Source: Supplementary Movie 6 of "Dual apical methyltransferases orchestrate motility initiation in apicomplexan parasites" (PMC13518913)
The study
The authors delete the gene for PCKMT, a SET-domain lysine methyltransferase, from Toxoplasma gondii tachyzoites with a rapamycin-inducible system (DiCre/loxP), add back a second copy, and test steps of the parasite's lytic cycle.

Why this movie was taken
It tests whether PCKMT's enzymatic activity matters for gliding. Free parasites were placed on serum-coated glass in gliding buffer and filmed in transmitted light (DIC). Three panels: left, the parental strain DiCreΔKu80 without rapamycin (-Rapa); middle, parasites with endogenous PCKMT (loxPpckmt-Halo) removed by rapamycin (+Rapa) and a wild-type second copy (pckmt com-SYFP2); right, the same but with a second copy carrying H542A, a point mutation designed to disrupt catalysis. The Halo and SYFP2 tags are not shown as fluorescence. Coloured dots and lines are tracking overlays: blue left, green middle, red right. The methods give one frame per second; the printed clock (read as min:s) runs from 00:00 to 04:59. Scale bar 10 µm.

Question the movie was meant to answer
How do parasites carrying the H542A copy of PCKMT move on the glass, compared with parasites carrying a wild-type copy and with the parental strain?

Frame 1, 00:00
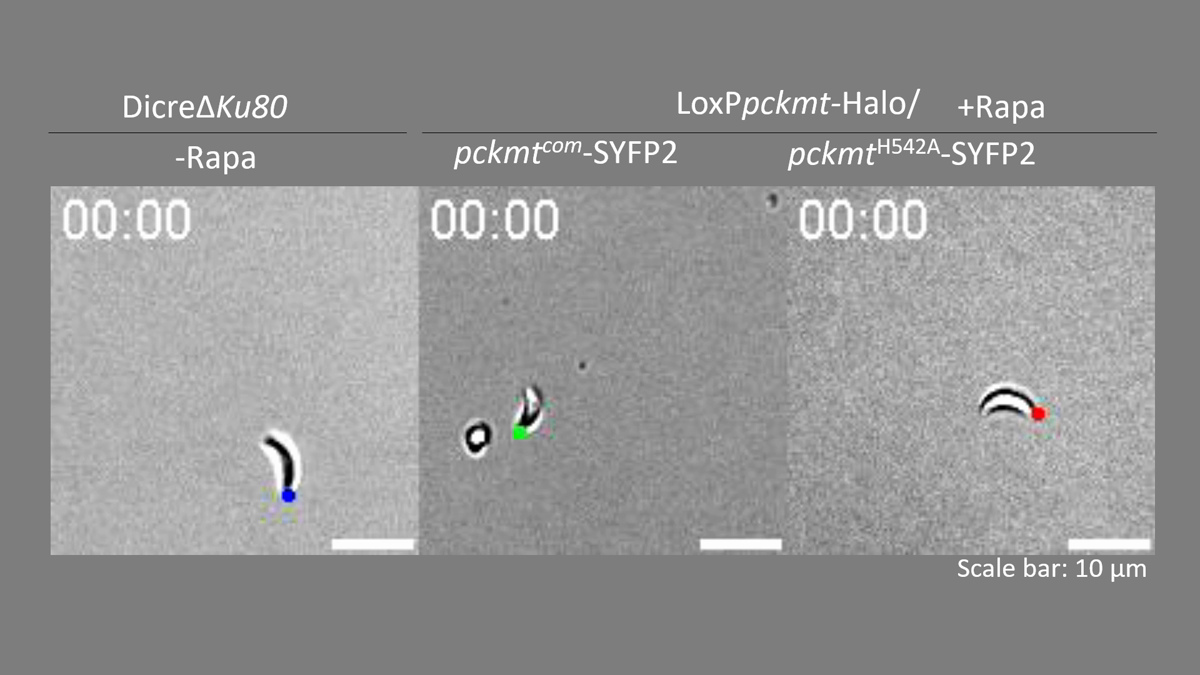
Toxoplasma tachyzoites are polarised, crescent-shaped cells that move without cilia or crawling protrusions. From other work, calcium signalling triggers micronemes to release adhesins at the apical tip. The adhesins bind the substrate, and actin filaments coupled to their tails are driven rearward by myosin A, anchored in the inner membrane complex beneath the plasma membrane. The cell is thereby pushed forward, apical end first. On glass, this normally gives circular gliding, helical gliding or upright twirling, and the parasite uses the same machinery to invade and leave host cells. Another SET-domain methyltransferase, AKMT, is already known to be needed for efficient motility, so lysine methylation could plausibly control this system. The H542A copy asks whether PCKMT's catalysis, rather than just its presence, is required.

At time zero, each tracked parasite lies on or near the serum-coated glass, with the marker at one end and no path drawn yet. The H542A parasite keeps a smooth crescent about 7 µm long, similar to the parental cell, so its gross shape looks intact. The complemented parasite appears shorter, probably because it is tilted, and the compact round body beside it may be another parasite seen end-on. One still frame cannot show which cells have active motors.

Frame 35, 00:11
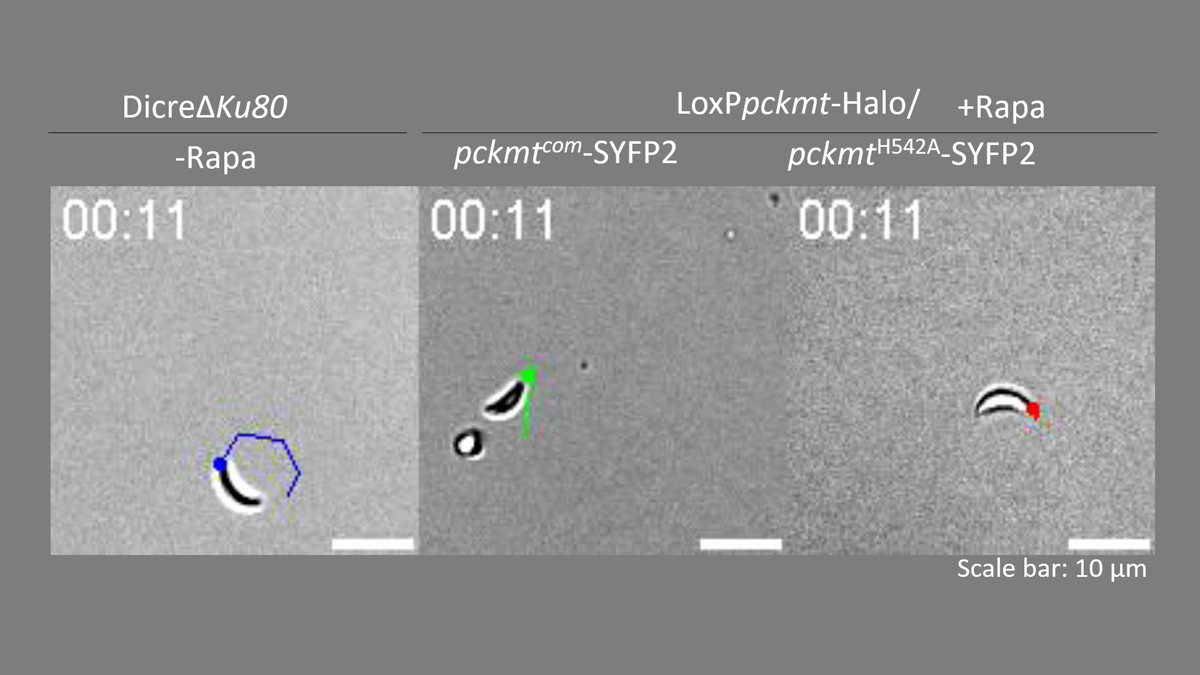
The parental parasite is already gliding in a circle, so its motor is engaged and its adhesins are gripping the glass. It travels counterclockwise through more than half a turn, about 17 µm at roughly 1.6 µm/s, with the body leading and the marker following. The tracked end is therefore probably the posterior. The cell's fixed curvature probably helps turn rearward adhesin transport into an arc.

The complemented parasite is moving from the start too, its rear covering 7–8 µm at about 0.7 µm/s, but in a different manner. Its front leans slightly clockwise between 00:02 and 00:05, lifts until the body looks almost round at 00:06, then comes down by 00:07–00:08 swung sharply counterclockwise. In other work, helical gliding has this form: the parasite arcs clockwise while rolling about its long axis, lifts its apical end and flips back (PMC3906025). One cycle is only suggestive.

The H542A parasite keeps the same orientation and shifts by less than 1 µm, within jitter or drift, so it shows no productive gliding. Its motility may not be triggered, or adhesion or force transmission may be failing. With one cell over 11 s, it could also simply be pausing.

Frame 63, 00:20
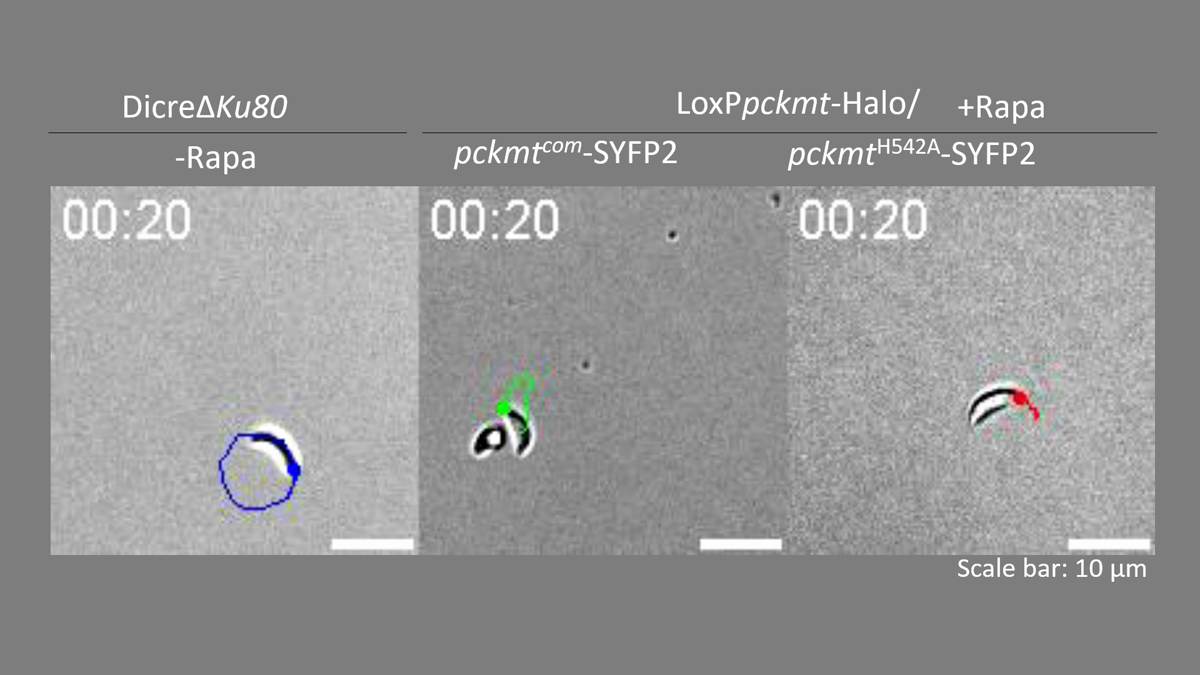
The H542A parasite now shows slow directed movement, so its early stillness was a pause and not a lack of motility. From about 00:15, its tracked rear advances roughly 2 µm along the cell's curve while the opposite end tips forward and the crescent turns counterclockwise. Both ends shifting along the body axis argues against jitter and suggests that adhesion and motor force are at least partly coupled. At about 0.2–0.3 µm/s it is still far slower than the parental cell. Weak activation, poor adhesin grip or inefficient force transmission could each explain this.

The parental parasite completes its first circle and begins retracing it, still near 1.6 µm/s, which indicates sustained motor output and a stable turning geometry.

The complemented parasite keeps turning counterclockwise, swinging its leading end past its neighbour while its rear travels about 5 µm in a tight arc. That neighbour changes from round to elongated, supporting the idea that it is another parasite tilting relative to the glass.

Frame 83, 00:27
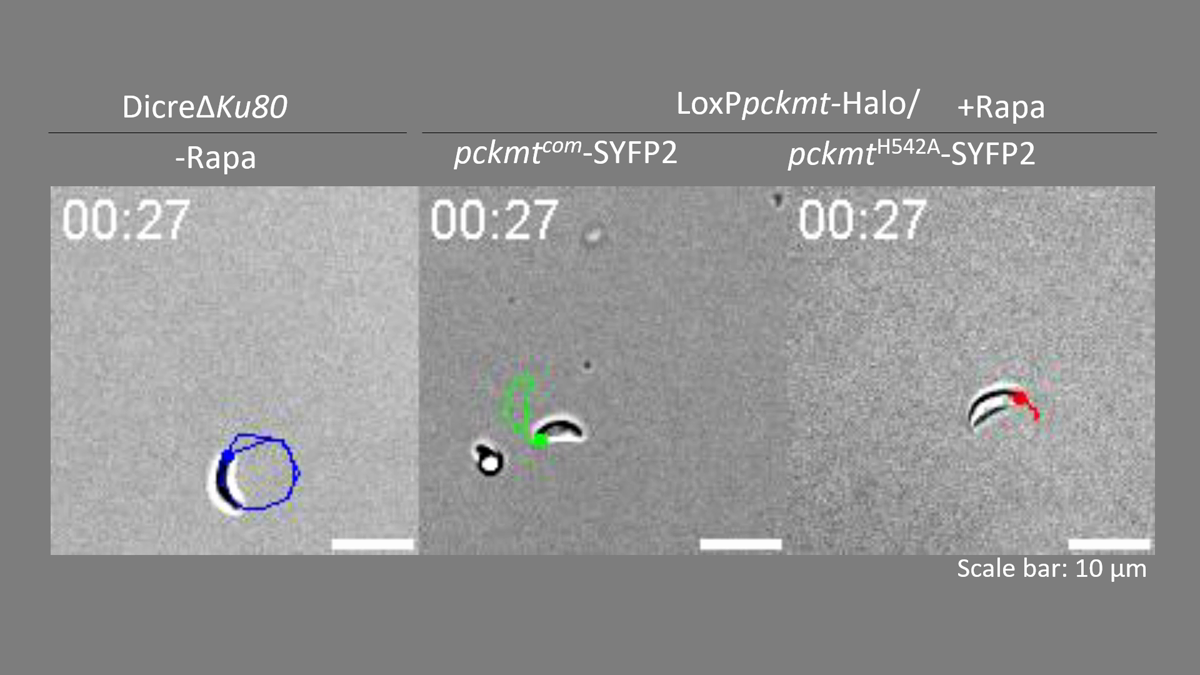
The H542A parasite has stalled again: its crescent and rear marker hold the same place throughout, so the slow advance was a brief burst of about 2 µm. Its motor can apparently produce some movement, but activation, adhesin grip or force coupling is not being sustained. A normal pause is still possible.

The parental parasite keeps to its circle, but unevenly. Its body creeps at about 1 µm/s until 00:24, jumps through roughly a quarter of the circle by 00:25, then slows again to under 1 µm/s. Adhesive contacts probably hold and then release while the motor stays engaged.

The complemented parasite tips up until it looks almost round at 00:22, then lies flat by 00:23, its free end swung roughly 90° counterclockwise. Its rear moves 5–6 µm, mostly during this flip, and the front then drifts slowly clockwise. Lift, counterclockwise flip and clockwise lean repeat the sequence seen around 00:06, which fits helical gliding better than slipping on a failing contact. Its neighbour still alternates between round and elongated, either twirling or rocking on a loose attachment.

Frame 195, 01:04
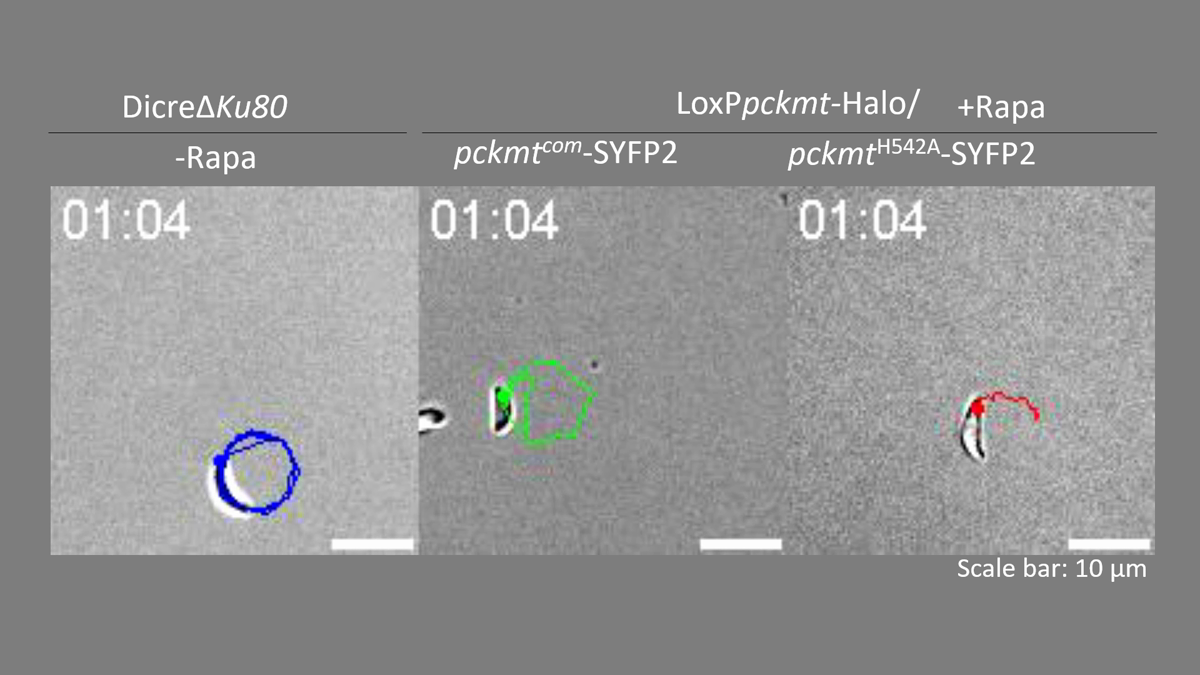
The H542A parasite resumes circular gliding, so its earlier stall was a pause and motility was not lost. It rests until about 00:37, advances roughly 3 µm by 00:45, then creeps on at under 0.2 µm/s. Its rear covers about 6 µm in all while the crescent turns counterclockwise, as in the other strains. Polarity and turning geometry therefore look intact, and what it lacks is speed and persistence. Weaker motor activation or force transmission, or adhesins that release slowly, could each explain this.

The parental parasite makes about two more turns on the same circle, averaging about 1.6 µm/s despite nearly halting from about 00:40 to 00:47, so an intact parasite also rests for several seconds.

The complemented parasite traces a wide counterclockwise loop, its rear travelling about 25 µm at roughly 0.7 µm/s. The loop is built from repeated cycles: the front bends slowly clockwise, lifts (as at 00:43), then drops back swung about 50° counterclockwise, and the rear rests around 00:44–00:49. This fits helical gliding. It is slower than the parental cell but clearly outpaces H542A. Its neighbour flattens into a crescent by 00:50 and moves about 5 µm away, turning counterclockwise, so it is another parasite and probably a gliding one.

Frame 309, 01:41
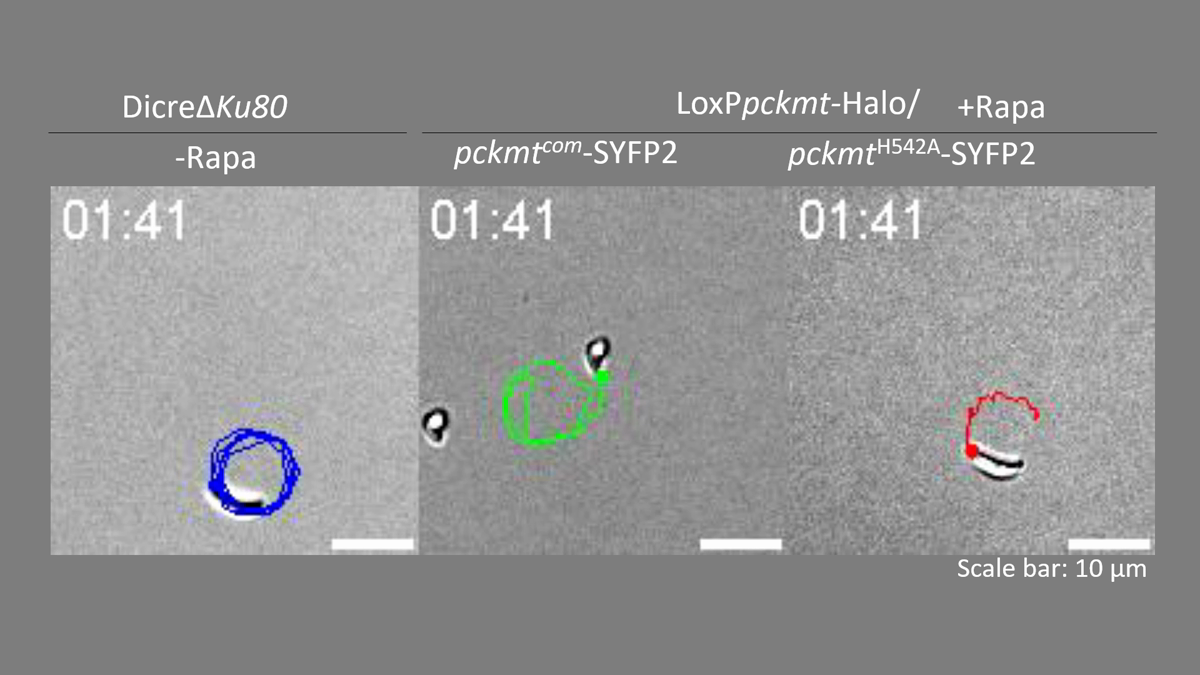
The H542A parasite keeps its circular programme but runs it slowly and in short pushes. Its rear barely moves until about 01:16, creeps on, covers roughly 2–3 µm between 01:29 and 01:35, then nearly stops. Over 37 s it covers 5–6 µm (0.15 µm/s) while the crescent turns roughly 70° counterclockwise. Repeated restarts make permanent loss of activation unlikely; weak force transmission or slow adhesin turnover fits better, although intermittent signalling remains possible.

The parental parasite completes about two more turns at around 1.7 µm/s without an obvious long pause, so its grip and release cycle sustains travel.

The complemented parasite lifts its front again and again, at about 01:09, 01:18, 01:25, 01:33 and 01:41, roughly every 8 s, and moves on between lifts. Its rear covers about 21 µm (0.5–0.6 µm/s), following its first loop and then leaving it. So regular a cycle looks like the flip phase of helical gliding rather than accidental loss of front contacts. Its neighbour stays near the same place, looking round from 01:23 to 01:35, consistent with standing upright, though spinning cannot be confirmed.

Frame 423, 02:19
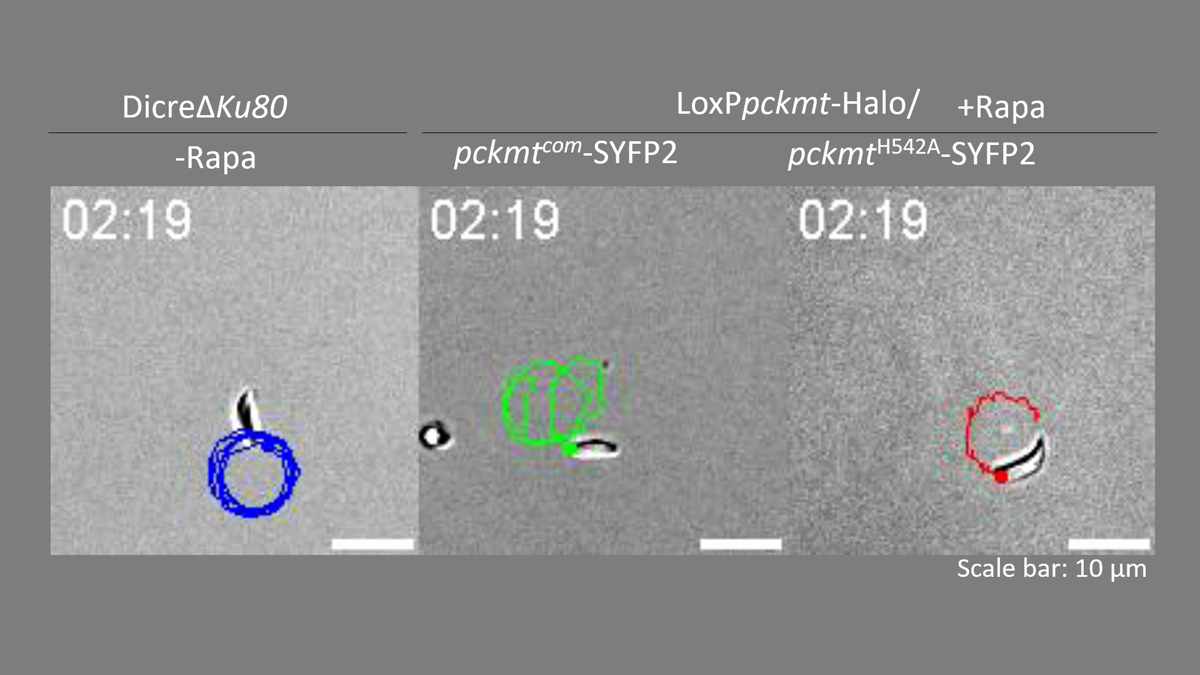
The H542A parasite keeps gliding in weak strokes: its rear advances roughly 2.5 µm by 01:48, nearly stalls until 02:06, gains about 2 µm by 02:13, then stops again. That makes about 0.14 µm/s, with a further counterclockwise turn near 60°. In 139 s it has traced a little over 60% of a circle, yet the radius of that arc, about 5 µm, matches the parental one. The defect therefore looks like one of sustained drive or adhesin turnover, with steering preserved.

The complemented parasite settles from its tilt and starts a second counterclockwise loop beside the first. It covers about 18 µm, slowing around 02:00–02:06 then accelerating, so pauses alone do not distinguish H542A; its speed and recovery do. It lifts to an almost round view at 02:17 and lies flat again by 02:19, front swung counterclockwise, another helical-type flip. Its neighbour still alternates between round and elongated, fitting rocking or twirling on a small contact.

The parental parasite makes about 1.7 more turns at about 1.7 µm/s, then breaks its rhythm. From about 02:13 to 02:17 its front bends outward off the circle while its rear hardly advances; by 02:18–02:19 it points outward with its curvature reversed. It has probably rolled about its long axis, a brief change of gliding mode.

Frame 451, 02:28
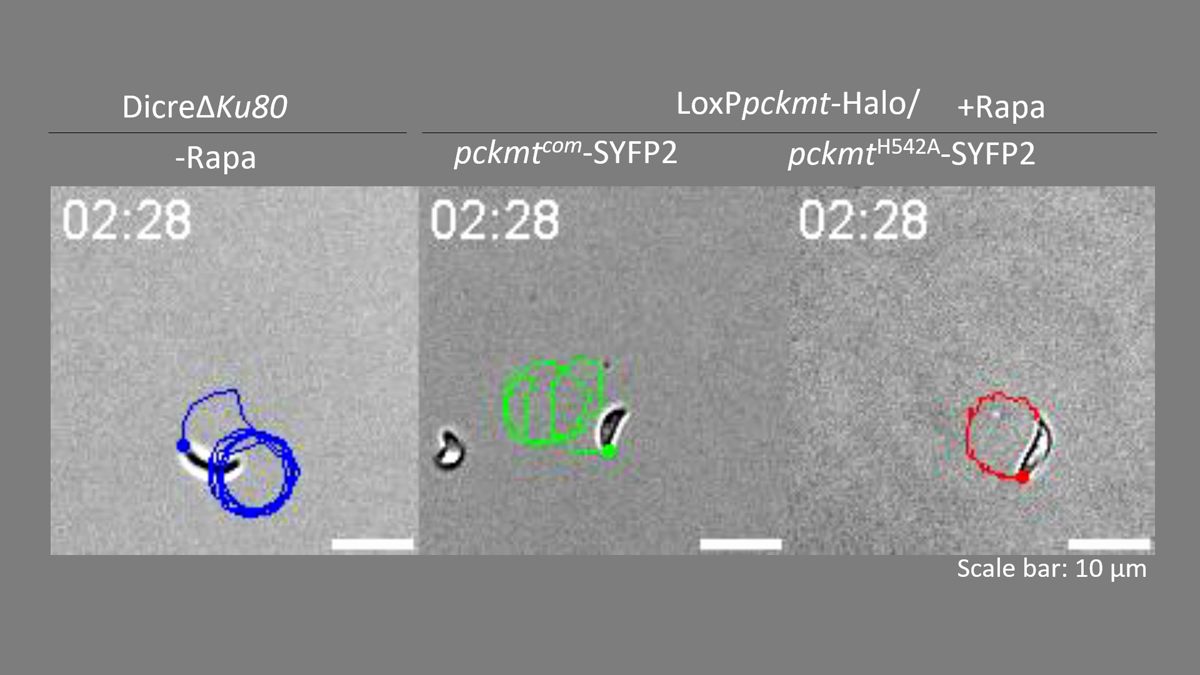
The parental parasite leaves its orbit without losing drive. It heads outward from the old circle, regains its usual curvature by 02:20, curls counterclockwise into a new arc beside it, and by 02:28 its front crosses the old track. Its rear covers about 18 µm in 9 s (near 2 µm/s), so the adhesins probably regripped quickly while the motor stayed engaged.

The complemented parasite's rear advances only slowly at first while its front leans about 10° clockwise. Between 02:23 and 02:25 the body flips counterclockwise by more than 45° and briefly looks shorter, as if lifted, then its rear creeps on, about 5 µm in all. This is one more round of the clockwise lean and counterclockwise flip that marks helical gliding in other work. Its neighbour is now a small crescent that keeps changing orientation, consistent with rocking or twirling.

The H542A parasite is nearly still until 02:23, then makes one of its stronger strokes: roughly 2.4 µm in 5 s (about 0.5 µm/s), turning about 25° counterclockwise. Its motor can thus briefly approach complemented speeds, which favours a defect in sustaining force or adhesin turnover, though intermittent signalling also fits.

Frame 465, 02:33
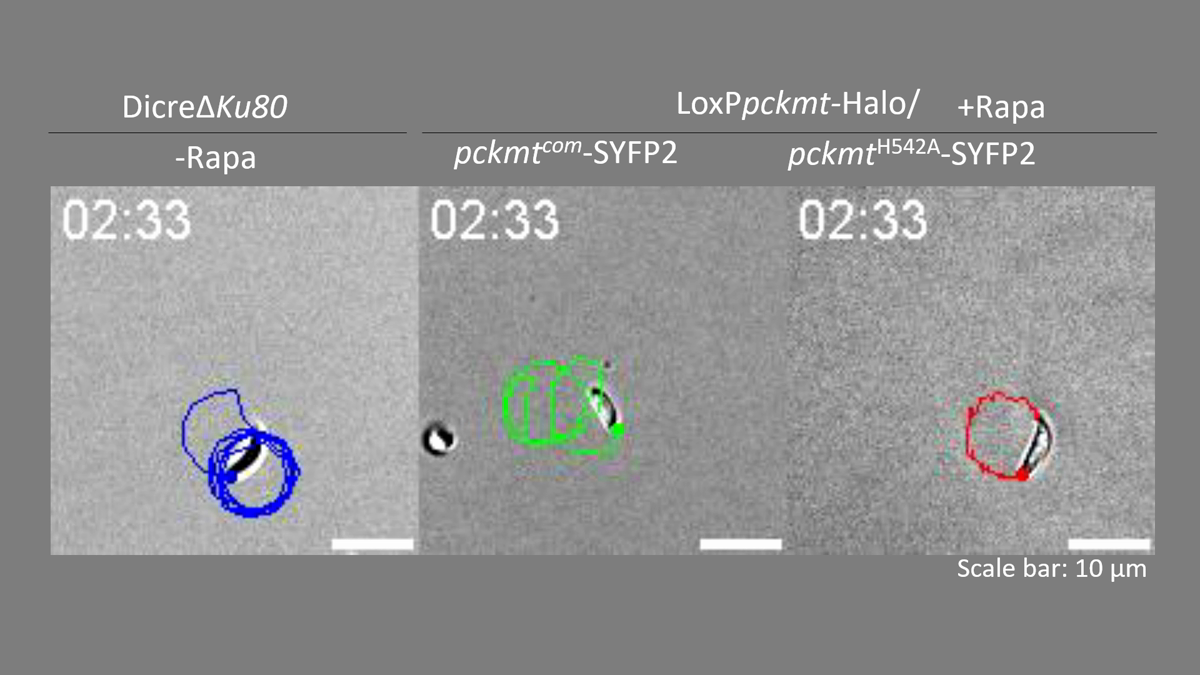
The H542A parasite has stopped after its strongest recent stroke: its rear and crescent hold the same place for all 5 s. The burst was not sustained, as in its earlier push-and-pause cycles, but so short a rest cannot separate exhausted force, adhesins that stay gripped, or a lapse in signalling.

The complemented parasite goes through another flip. Its front bends clockwise and lifts at 02:30, looks almost round at 02:31 and lies flat by 02:32, swung counterclockwise by about 50°. Its rear moves only about 3 µm, mostly around the flip, so a rear contact probably holds while the front is off the glass, as expected at the end of a helical gliding cycle. Its neighbour goes from crescent to round from 02:31, consistent with standing upright; rotation cannot be confirmed.

The parental parasite keeps gliding on its new counterclockwise arc, turning roughly 80° as it crosses its old circle. Its rear covers about 7 µm, but slows from near 3 to about 1 µm/s, probably as adhesive contacts resist release while the motor stays engaged.

